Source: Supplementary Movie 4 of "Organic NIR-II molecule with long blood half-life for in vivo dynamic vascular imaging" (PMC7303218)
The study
The authors made a small fluorescent dye, LZ-1105, that absorbs and emits beyond 1000 nm (the NIR-II window). They inject it into the bloodstream of anaesthetised mice and film vessels through the skin in several models of disturbed blood vessels.

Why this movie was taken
It belongs to a series on hindlimb ischemia, in which the femoral artery and vein of one hindlimb were closed with a hemostatic clip for 1, 4, 8 or 12 h; this is the 12 h case. LZ-1105 (5 mg/kg) was injected intravenously in a shaved female ICR mouse, then the clip was removed and the limb imaged. Brightness reports dye in the blood (1064 nm excitation, 1400 nm long-pass filter, 300 ms exposure). Single panel. The printed clock is in seconds, from 0 to about 603 s; that zero is clip removal is likely but not stated. "×100" is probably playback speed. No scale bar is visible in the frames supplied.

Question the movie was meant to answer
Does dye signal appear in the limb vessels after the clip is removed and, if so, where, when and how does it change?

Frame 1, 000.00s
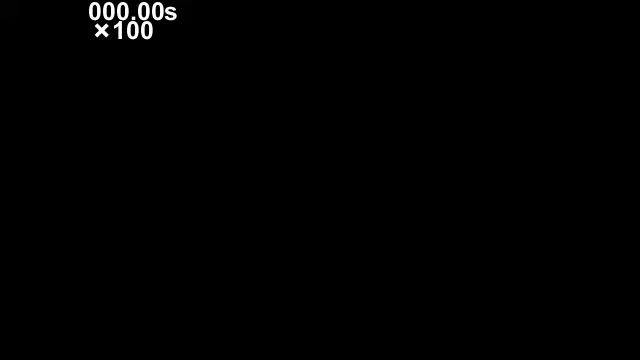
The mouse hindlimb is fed mainly by the femoral artery, which branches through thigh and calf into the arterioles and capillaries supplying muscle and skin; blood drains back through the femoral vein alongside it. Small collateral arteries normally offer a minor bypass. Here both femoral vessels were clipped for 12 h, long enough, from other work on limb ischemia, to deplete muscle ATP, injure endothelium, swell capillaries and favour clotting in stagnant blood. Reopening the trunk therefore need not restore flow further down, the "no-reflow" problem, and damaged endothelium may leak when flow does return. LZ-1105 was put into the circulation before the clip came off, so it should mark blood newly delivered to the limb; where and how fast it appears will test which routes are still open.

At clock zero the limb carries no detectable LZ-1105: neither a femoral trunk nor any branch stands out, and tissue background is equally dark. This fits a limb still cut off from dye-carrying blood, with collaterals delivering too little to register. It does not mean the vessels are empty, since trapped, undyed blood would be invisible, and dye below the display threshold would look the same. Whether the vessels are blocked or simply not yet reached cannot be judged yet.

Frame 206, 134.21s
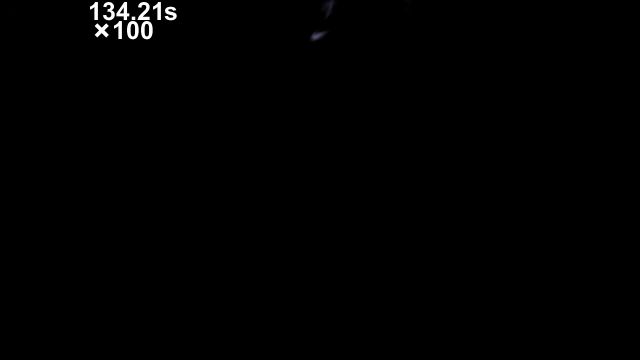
Dye-carrying blood has probably begun to enter a small part of the limb, but only after a long delay. No LZ-1105 is detectable at 113 s; by 134 s two short, faint streaks have appeared close together at one edge of the imaged area, with a barely visible trace further along that edge. In a healthy mouse, blood reaches the hindlimb within seconds. If clock zero is clip removal, a lag of about two minutes suggests high resistance, from spasm, clot or swollen endothelium, or flow creeping in through collaterals.

The streaks do not join into a femoral trunk and no branches fill beyond them, so most of the limb still shows no sign of reperfusion. They could be shallow stretches of a longer vessel whose deeper parts stay below the display threshold, or dye leaking locally through injured endothelium. A later clip release or a shift of the limb could also explain the onset; whether the streaks lengthen and connect will help decide.

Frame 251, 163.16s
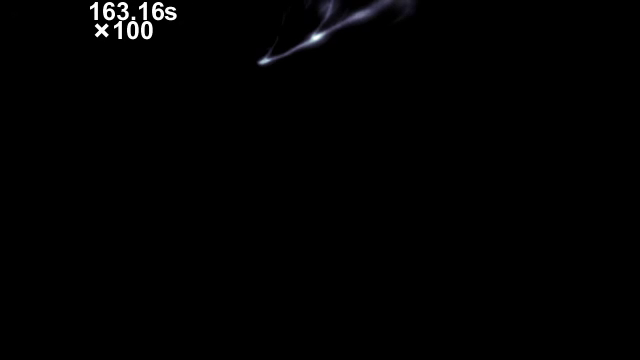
Dyed blood enters this vessel from its side branches and runs toward its wide end, so the first filling gives a direction. At the first junction, dye comes in along a side branch, turns a sharp corner and advances toward the wide end only, reaching the edge of the imaged area by about 147-150 s. At 137 s it appears at a second junction farther along, where a thin side branch meets the vessel. From there a column advances toward the first junction and arrives about 10 s later, so the earlier streaks were parts of one branched vessel rather than local leakage.

As that column arrives, the stretch just past the first junction loses about half its brightness for some 5 s and then recovers, while the vessel farther along stays steady. That fits undyed blood being pushed ahead of the column, and is hard to explain by a dim vessel gradually crossing the display threshold. Branches converging on a widening vessel are what a draining vein should show, so this is probably a vein, with dye having reached its branches through collaterals or deeper arteries. The vessel type itself is not labelled.

LZ-1105 then keeps building up, most strongly at the two junctions. The vessel still ends abruptly just past the second junction, with nothing detectable beyond: it may be blocked, or dive too deep to register.

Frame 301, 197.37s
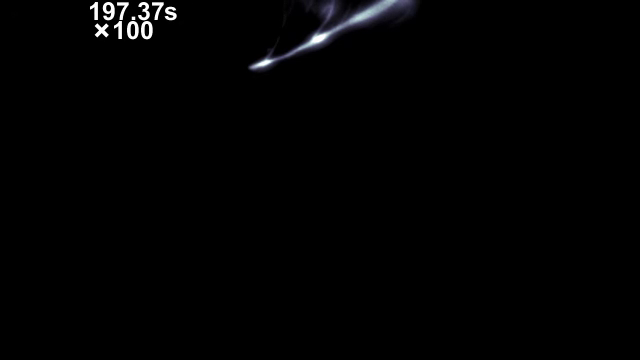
Dyed blood keeps accumulating in the same vessel, and its visible end creeps outward past the fork with the thin side branch, so the earlier end point was not a fixed block. The length beyond the fork grows from about a sixth to a third of the distance between the two junctions, mostly before about 185 s. This creep runs opposite to the first filling, which went toward the wide end, and is far slower. That fits dye mixing backward into a stagnant, unfed stretch, though a dim stretch gradually crossing the display threshold would look the same.

The wide stretch beyond the first junction, toward the edge of the imaged area, brightens strongly, as expected if the branches go on delivering dyed blood toward it. The thin side branch near the tip stays faint, so the larger branch at the first junction is probably the main contributor, although so thin a vessel would hold little dye anyway.

A soft halo grows around the junctions and the wide stretch. Leakage through injured endothelium is possible, but light scattered from a brighter vessel could produce it too. The tissue beyond the tip still shows no detectable LZ-1105, so visible reperfusion remains confined to this vessel and its few branches.

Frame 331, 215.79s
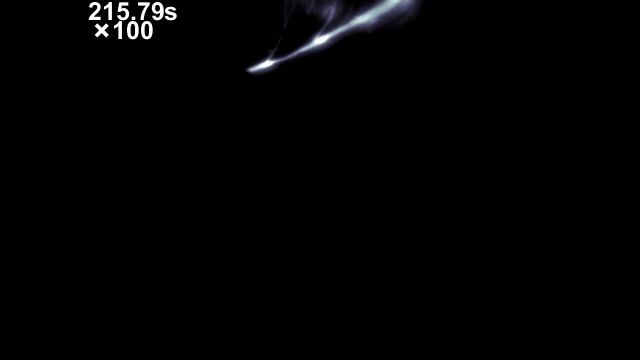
Filling of the visible vessel is slowing down: dyed blood spreads more evenly along it but reaches little new territory. The stretch between the first junction and the wide part brightens into a more continuous column, and the thin side branch near the tip becomes slightly easier to follow. The wide part itself gains little, so its dye level may be approaching that of the blood supplying it; the junctions are too bright on this display to judge.

The visible end advances only slightly, mostly by about 205 s, and a small shift of the limb blurs the measurement. This favours a stretch with very slow flow, or a vessel diving deeper, over a freely advancing column of blood.

A faint spur beside the wide part appears around 205 s and persists, perhaps a small branch or local leakage. The halo does not clearly spread, so there is no new support for widespread leakage. Tissue beyond the tip still shows no detectable reperfusion.

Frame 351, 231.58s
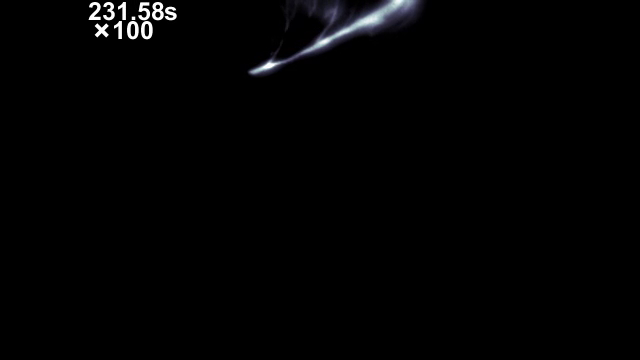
Dye is evening out along the vessel rather than advancing into new tissue. The first junction, until now one of the brightest points, loses intensity steadily while the stretch between it and the wide part brightens, so the two nearly match by 231 s. Probably the dye-rich blood that collected at the first junction is being mixed or carried toward the wide end by slow flow, the same direction the vessel took when it first filled. A slight tilt or deepening of the junction as the limb drifts could also dim it. The junction near the tip is still too bright on this display to judge.

The wide part brightens a little further, so my earlier suggestion that it was nearing the level of its supply was premature. The faint branches beside it become slightly clearer, which fits limited filling of small vessels but could also be scattered light.

The visible end moves only with the limb. Tissue beyond it remains without detectable LZ-1105, so there is still no sign of reperfusion there.

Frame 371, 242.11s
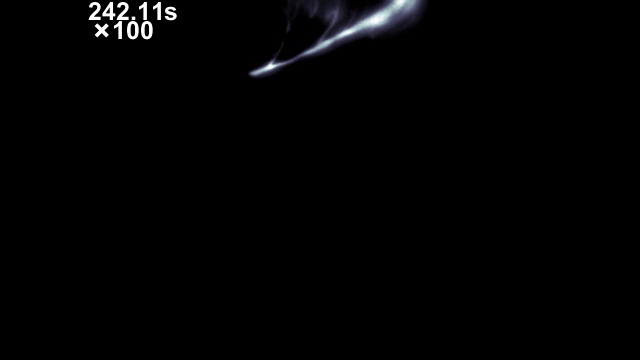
Dye in the visible vessel keeps shifting toward its wide end, with no new territory reached. The first junction dims further, and the stretch beyond it, which only matched it at 231 s, is now clearly brighter; the wide part also gains intensity over the same ten seconds. The brightest point of that stretch has also begun to slide along the vessel toward the wide end, by a small but steady amount relative to the small branch beside it. The change is gradual and runs the same way throughout, so it is more than flicker.

Slow flow carrying dye-rich blood from the junction toward the wide part explains all of this, and agrees with the first filling of the vessel, as expected of a vein draining toward a larger trunk. Fresh dyed blood entering from the wide end could also brighten that part, but would not by itself explain the dimming junction. The sliding is much slower than the first front, and the limb is still drifting and turning slightly, so a change in which part of the vessel lies closest to the skin remains possible.

The junction near the tip also loses some intensity, while the visible end stays put relative to it. Tissue beyond still shows no detectable LZ-1105.

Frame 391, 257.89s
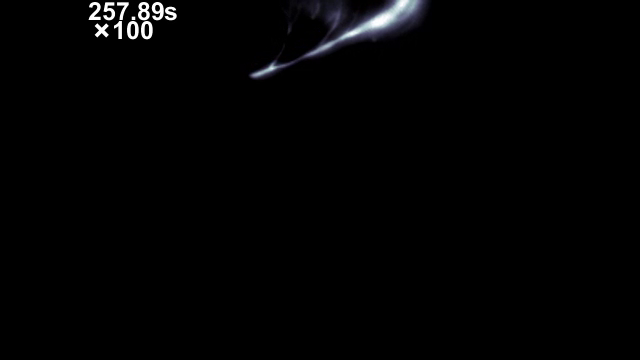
The balance of dye along the vessel keeps tipping toward its wide end. The wide part brightens and its brightest zone broadens, while the junction near the tip and the first junction both dim gradually. The bright stretch between the first junction and the wide part goes on sliding toward the wide part and increasingly merges with it.

Slow flow washing dye-rich blood from the narrow vessel toward a larger trunk would fit this, as in a draining vein, with less dyed blood replacing it from the tip side. It is the direction the vessel showed when it first filled. The limb's slow drift and turn could mimic some of the sliding, and fresh dye reaching the wide part from elsewhere remains possible. If the display is rescaled as that part brightens, the dimming elsewhere could be only relative.

The soft signal around the wide part strengthens along with it, so scattered light explains it as well as leakage does. The visible end moves only with the limb, and tissue beyond still shows no detectable LZ-1105: redistribution continues without visible reperfusion of new territory.

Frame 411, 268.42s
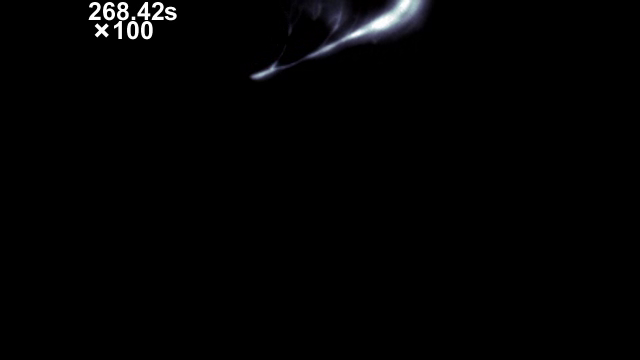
Dyed blood continues to build up toward the wide end while the narrow vessel loses signal, the same slow trend as before. The core of the wide part brightens until the display is nearly saturated, and the bright stretch leading into it also gains and moves a little closer to it. Meanwhile the first junction, the thin segment beyond it and the junction near the tip each dim slightly.

The small branch joining just before that bright stretch becomes a little crisper near its bend. A faint vessel gaining while the narrow main vessel fades is hard to explain by display rescaling alone, which weakens that caution, though sharper focus could contribute. If this is a draining vein, as its first filling suggested, side branches like this one may now be delivering dyed blood to the wide part while supply from the tip side falls.

The soft halo widens little, giving no new support for leakage. Tissue beyond the tip shows no detectable LZ-1105.

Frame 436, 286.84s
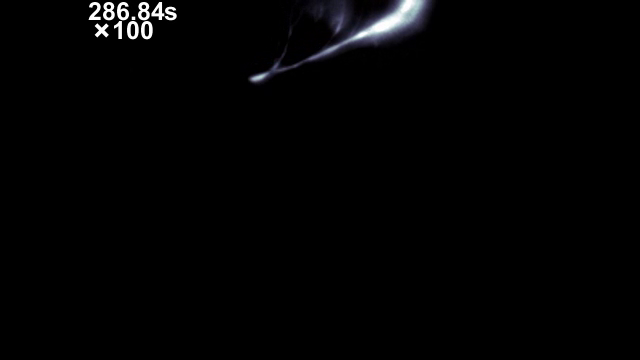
Dyed blood still accumulates in the wide part, but the dye pattern near the tip is now shifting the other way. The wide part's saturated core lengthens and merges with the bright stretch leading into it, although saturation hides any further rise there. Near the tip, the junction keeps dimming while the closed-looking end beyond it brightens into a compact spot, mostly after about 279 s. The thin segment between the junctions and the side branch near the tip also become easier to follow by 284-287 s.

Steady washout toward a larger trunk can therefore not be the whole story: it may still describe the stretch near the wide part, but past the fork some dyed blood is probably creeping backward into, or pooling at, a poorly draining end. A slight tilt of the drifting limb could also bring that end and the thin segment closer to the skin while deepening the junction.

The visible end gains almost no ground, and tissue beyond it still shows no detectable LZ-1105. The halo widens only with the bright core, as scattered light would.

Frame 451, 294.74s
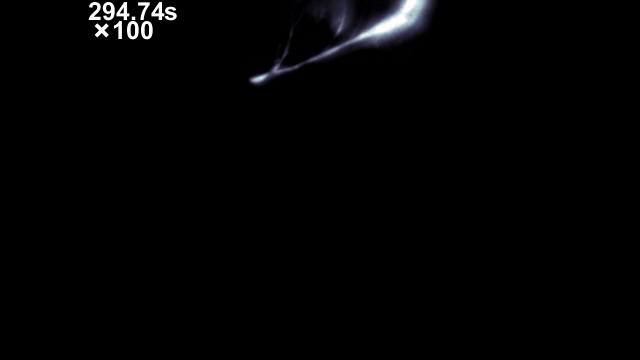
Dyed blood stays concentrated at the wide end and in the compact spot at the tip, and its distribution changes little. The wide part's saturated core broadens slightly, while the bright stretch leading into it loses a little of its separate peak and blends in. That fits dye still entering or collecting in the widest part, although saturation hides how much.

The tip spot holds its brightness, so its earlier rise was not flicker; pooling in a slow or poorly draining end remains plausible. Just behind it, the fork between the thin segment and the side branch becomes sharper from about 289 s, and a fine second strand shows beside the branch's base by 292 s. These small vessels may be carrying slightly more dye, but a change in depth or focus as the limb shifts could resolve vessels already filled.

The visible end does not advance, and tissue beyond it still shows no detectable LZ-1105, so reperfusion there remains undetected about 160 s after dye first appeared.

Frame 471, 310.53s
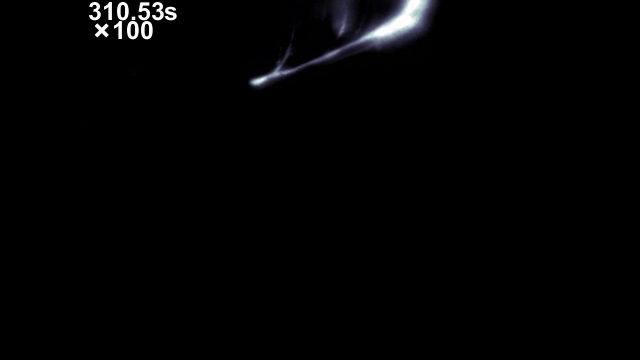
Dyed blood keeps collecting in the wide part, whose saturated core broadens gradually, while the stretch leading into it stays dimmer and more even along its length. Part of that broadening comes from the limb's slow drift, which brings more of the wide part into view. The tip spot remains bright, and the short segment joining it to the fork fills in, so the two look more continuous. That fits dye lingering in a poorly draining end better than dye leaving it.

The side branch near the tip changes unevenly: its far portion fades while its base stays visible and tiny spurs show along it by about 305-310 s. Local redistribution among small vessels is possible, but the fork's outline also changes as the limb shifts slightly, so tilt or depth may account for much of this.

From about 303 s, a very faint strand runs alongside the main vessel near the wide part. It may be a companion vessel gaining dye or the edge of leaked dye; it is too weak to tell. Just beyond the tip there is still no detectable LZ-1105; much farther out and off to one side, a patch at the very limit of detection may be starting to show.

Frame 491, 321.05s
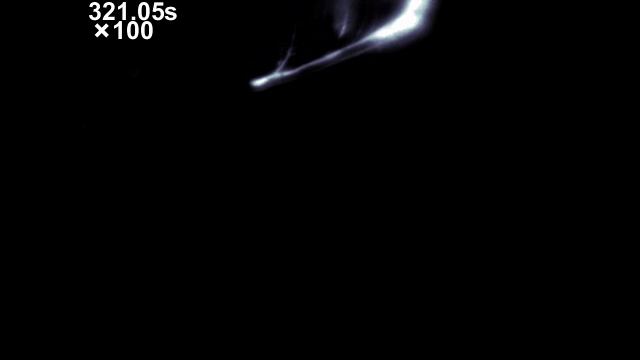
A second, thinner channel alongside the main vessel is probably gaining dyed blood. The very faint strand noted earlier sharpens gradually, most clearly by 318-321 s, into a narrow line that leaves the margin of the wide part and runs parallel to the main vessel toward the tip, with a darker gap between them. Diffuse leakage or scattered light should blur that gap, so a companion vessel is now the better reading. Limb arteries and veins typically run in such pairs; since the main vessel first filled toward its wide end, as a vein would, the companion could be the artery. Dye tracking along the connective-tissue sheath could also draw a line, and some of the sharpening may come from the slight drift of the limb.

Elsewhere little changes: the wide part's saturated core broadens marginally, the tip spot stays bright, as pooled dye would, and the side branch keeps its small spurs. Relative to the fork, the visible end has crept outward by about a quarter since 270 s, too slowly to see within this interval. The end keeps nearly the same place in the field while the vessel slides past, so something covering or shading the limb could also set where it seems to stop. Far beyond it, extremely faint patches are at the limit of detection.

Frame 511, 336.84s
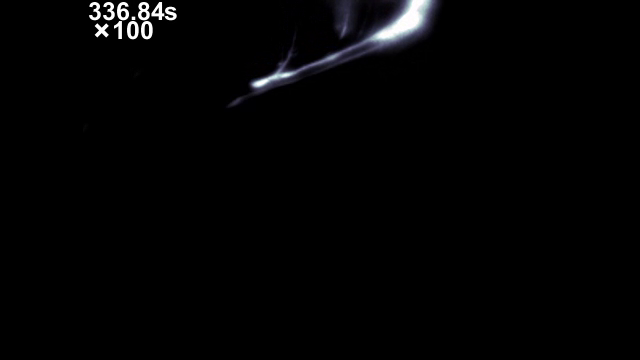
Dyed blood has now reached new territory beyond the long-standing tip, probably through the companion channel. A faint isolated streak appears past the tip at about 324 s, strengthens and lengthens, and by 332-334 s a thin link ties it to the companion line, which itself becomes continuous alongside the main vessel and passes beside the tip. This supports a true second vessel over scattered light, and opens a route separate from the main vessel.

The channel became visible near the wide part first and beyond the tip later, which suggests dye moving outward along the limb, as in a slowly reopening artery. The main vessel first filled the opposite way, so the two together look like an artery and its vein. However, the far streak showed before its link, so no clean front is seen; a wider or shallower stretch may simply have crossed the display threshold earlier.

The main vessel's tip stays bright and gains little ground, while the segment beside its fork brightens, consistent with pooling. Reperfusion just beyond remains one thin path without detectable branches; the patches much farther out are too faint to interpret.

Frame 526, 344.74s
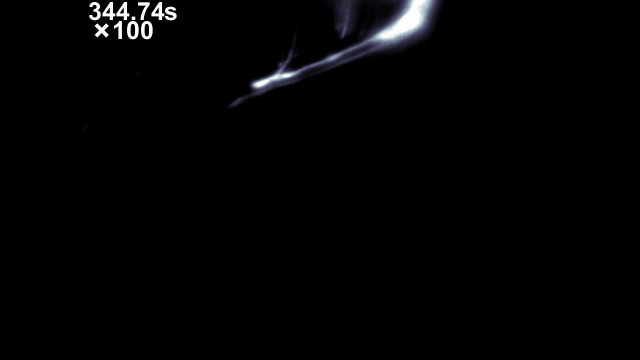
Dyed blood may be starting to appear much farther out, well beyond the companion channel's end. Two extremely faint patches persist, one roughly in line with that channel and one off to its side. Both have strengthened slowly, the side one since about 300 s and the other since about 315 s, and the side patch becomes slightly longer and more streak-like by 342-345 s. Short stretches of shallow vessel crossing the display threshold, with deeper links still hidden, would fit, and the companion channel itself first showed beyond the tip in that way. Local leakage or weak stray signal remains possible at this level.

The companion channel and the streak beyond the tip brighten until about 342 s but gain no clear length. By 345 s the streak, the small branch beside the wide part and the stretch leading into the wide part have each lost roughly a seventh of their brightness together, so filling has at least stopped rising. The main vessel's tip remains bright and nearly fixed, consistent with continued pooling.

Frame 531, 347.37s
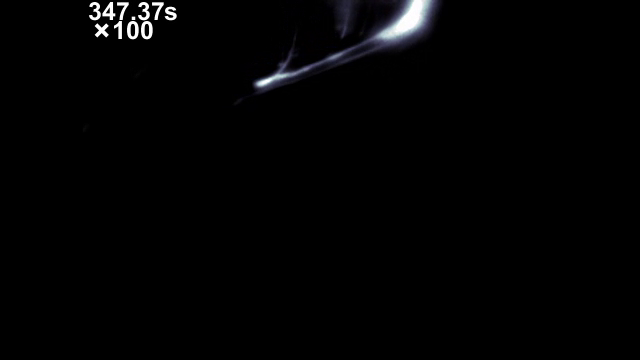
Dyed blood abruptly becomes less visible in several parts of the limb at once. Within about 2.6 s the streak beyond the tip fades to a faint trace, and the small branch beside the wide part and the stretch leading into it lose about a quarter to a third of their brightness. The segment at the fork and the midsection dim less, and the wide part's saturated core shrinks. The main vessel's tip draws back a little toward the fork.

The limb has not visibly shifted: the side branch, the small branch and the edge of the wide part all keep their places while the tip retreats. A sudden fall in arterial supply or a spasm squeezing these vessels would fit so widespread a change, with dye in the poorly fed end draining toward the wide part. A slight roll or deepening of the vessels without sideways movement is also possible, and weaker illumination could add to it. Illumination alone would not retract the tip or spare the thin side branch near it, which loses only about a twentieth.

The tip spot stays bright, so pooled dye remains. The two far patches are too faint for their lack of change to mean much. Whether the streak returns will show if the new path is still filled.

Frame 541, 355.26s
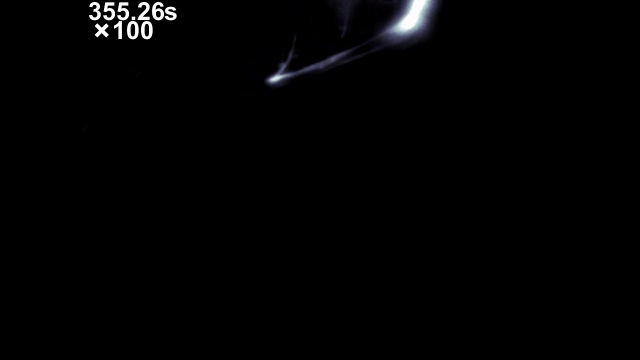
The paired vessels are losing visible dye along most of their length while the wide part stays saturated, and movement of the limb does not explain it. The streak beyond the tip does not return; it vanishes by about 350 s. The tip keeps drawing back, covering about half the distance to the fork, yet the side branch barely moves.

The main vessel dims and tapers next to the wide part, the gap to the fading companion channel opens there, and the first junction's bright spot disappears. Constriction or draining of poorly filled vessels could shorten the dyed column and narrow its neck. A local twist or sinking of tissue could do the same, by turning or deepening the vessels without moving the branch. The small branch beside the wide part loses about half its signal but the side branch near the tip only about a tenth, so a general dimming can be at most a minor part of this.

The tip spot is smaller but still bright, so some pooled dye remains. Visible reperfusion has contracted, though lost flow is unproven.

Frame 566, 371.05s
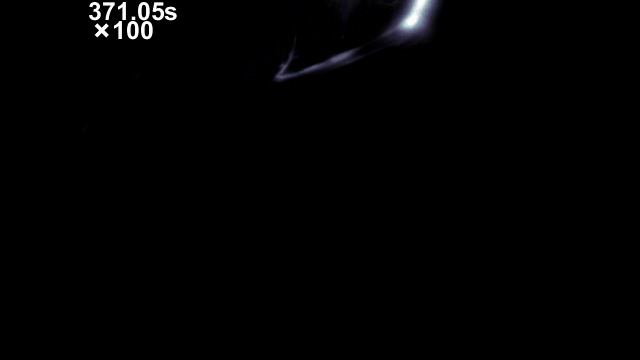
The visible dye column is breaking into separate pieces: both paired vessels stay thinned almost to nothing beside the wide part, while the segment midway along the pair regains almost a fifth of its signal. Constriction or compression at this neck could trap dyed blood beyond it, but a stretch that has sunk deeper or contains less dyed blood would look the same.

The tip spot fades steadily and draws back to the fork, until it is no brighter than the vessel beside it. This weakens my idea of lasting pooling there: the dye has drained or mixed away, or that end has turned out of view. Dye moving from the tip into the midsection, toward the wide end as in the first filling, would explain both changes, but no front is seen. The side branch loses only about a twentieth.

The wide part's saturated core now shrinks too, and the small branch nearby almost disappears. A general fall in displayed signal cannot be the cause, because the midsection gains and the side branch hardly changes, so these losses are local. Visible reperfusion keeps contracting, with no new territory reached, though lost signal does not prove stopped flow.

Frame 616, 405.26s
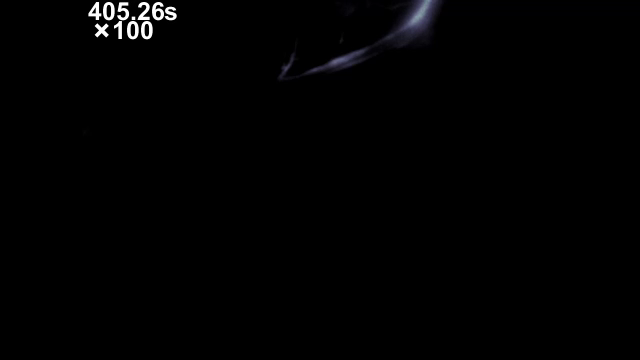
Dyed blood is evening out along the paired vessels: the wide part steadily loses its saturated core, while the nearly empty neck regains a faint link along both edges and the midsection broadens into two adjacent channels. The midsection's peak brightness hardly changes; the gain is in the neck and in the companion channel, so my suggestion that dye was trapped beyond a tightening neck is weakened. Flow from the wide part into the pair would fit, as would the neck relaxing or rising closer to the skin. LZ-1105 is reported to bind fibrinogen and stay long in the blood (PMC8358314), so clearance is unlikely to explain a loss over 34 s; outflow, dilution by less-dyed blood or tissue movement is more probable.

The soft fan beside the wide part persists as the core fades, so scattered light alone no longer accounts for it; leaked dye or small filled vessels are now likelier.

A small spot above the pair strengthens from about 389 s. It lies where the nearly vanished small branch ended, so it is probably the last visible piece of that branch regaining a little dye rather than a new vessel. The segment near the tip keeps fading, and nothing new fills beyond it.

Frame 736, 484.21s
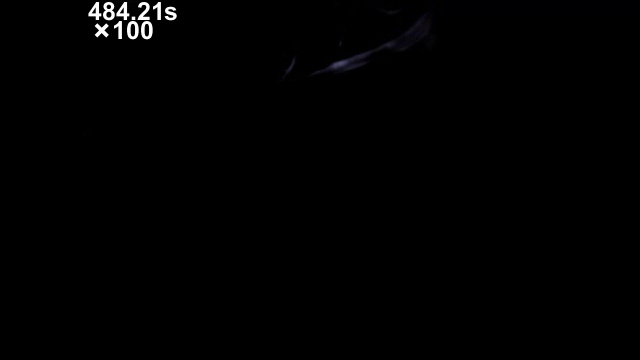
Dyed blood is disappearing fastest from the wide part, which falls from the brightest stretch to one of the faintest. The midsection of the pair dims by only about a quarter, so its two channels are now the strongest signal left. The thin stretch between midsection and wide part, and the companion channel, brighten a little until about 425-440 s before fading too. My idea that the wide part was emptying into the pair is weakened, because this gain is far smaller than the loss. Outflow toward the trunk, constriction, or renewed blockage upstream could each shrink the dyed column, as could tissue sinking or uneven illumination. Dimming is now nearly general, but its unevenness argues against a simple display change.

The core fades into the soft fan beside it, leaving a weak patch with a fairly defined lower margin. The fan dims too, so a stable pool of leaked dye is less likely, though some leakage remains possible.

Toward the tip, the link between pair and side branch vanishes, and the branch loses its spurs, leaving an isolated streak. No new vessels clearly fill beyond it: visible reperfusion is receding, though unseen flow may continue.

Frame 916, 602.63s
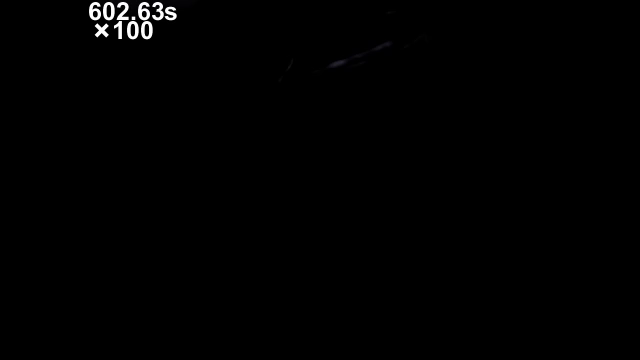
Ten minutes in, the limb shows almost no detectable dyed blood: visible reperfusion has been partial and is largely lost. The wide part and its soft fan drop out first, nearly gone by about 524 s, leaving the midsection as a separate piece that ends abruptly where it once joined them. The midsection then fades slowly, to less than half its brightness at 484 s. Its companion channel weakens more, to a trace by 603 s, and the side branch thins to a faint line; a compression step at about 600 s exaggerates the last of these losses.

This order suggests that the supply or outflow connection at the wide end stopped carrying much dyed blood, from spasm, swelling or renewed clotting, while a remnant lingered in poorly exchanging vessels. Delayed no-reflow after 12 h of ischemia would fit, but draining, bleaching of stagnant dye, sinking tissue or weaker illumination could contribute, especially to the general dimming. In the 8 h movie of this series the large vessels stay bright well past ten minutes, so loss of dye from the circulation is an unlikely cause.

The fan's disappearance further weakens a stable pool of leaked dye. No new vessel clearly fills. Signal appeared after about two minutes, stayed in a few vessels and faded; whether flow itself stopped remains unresolved.

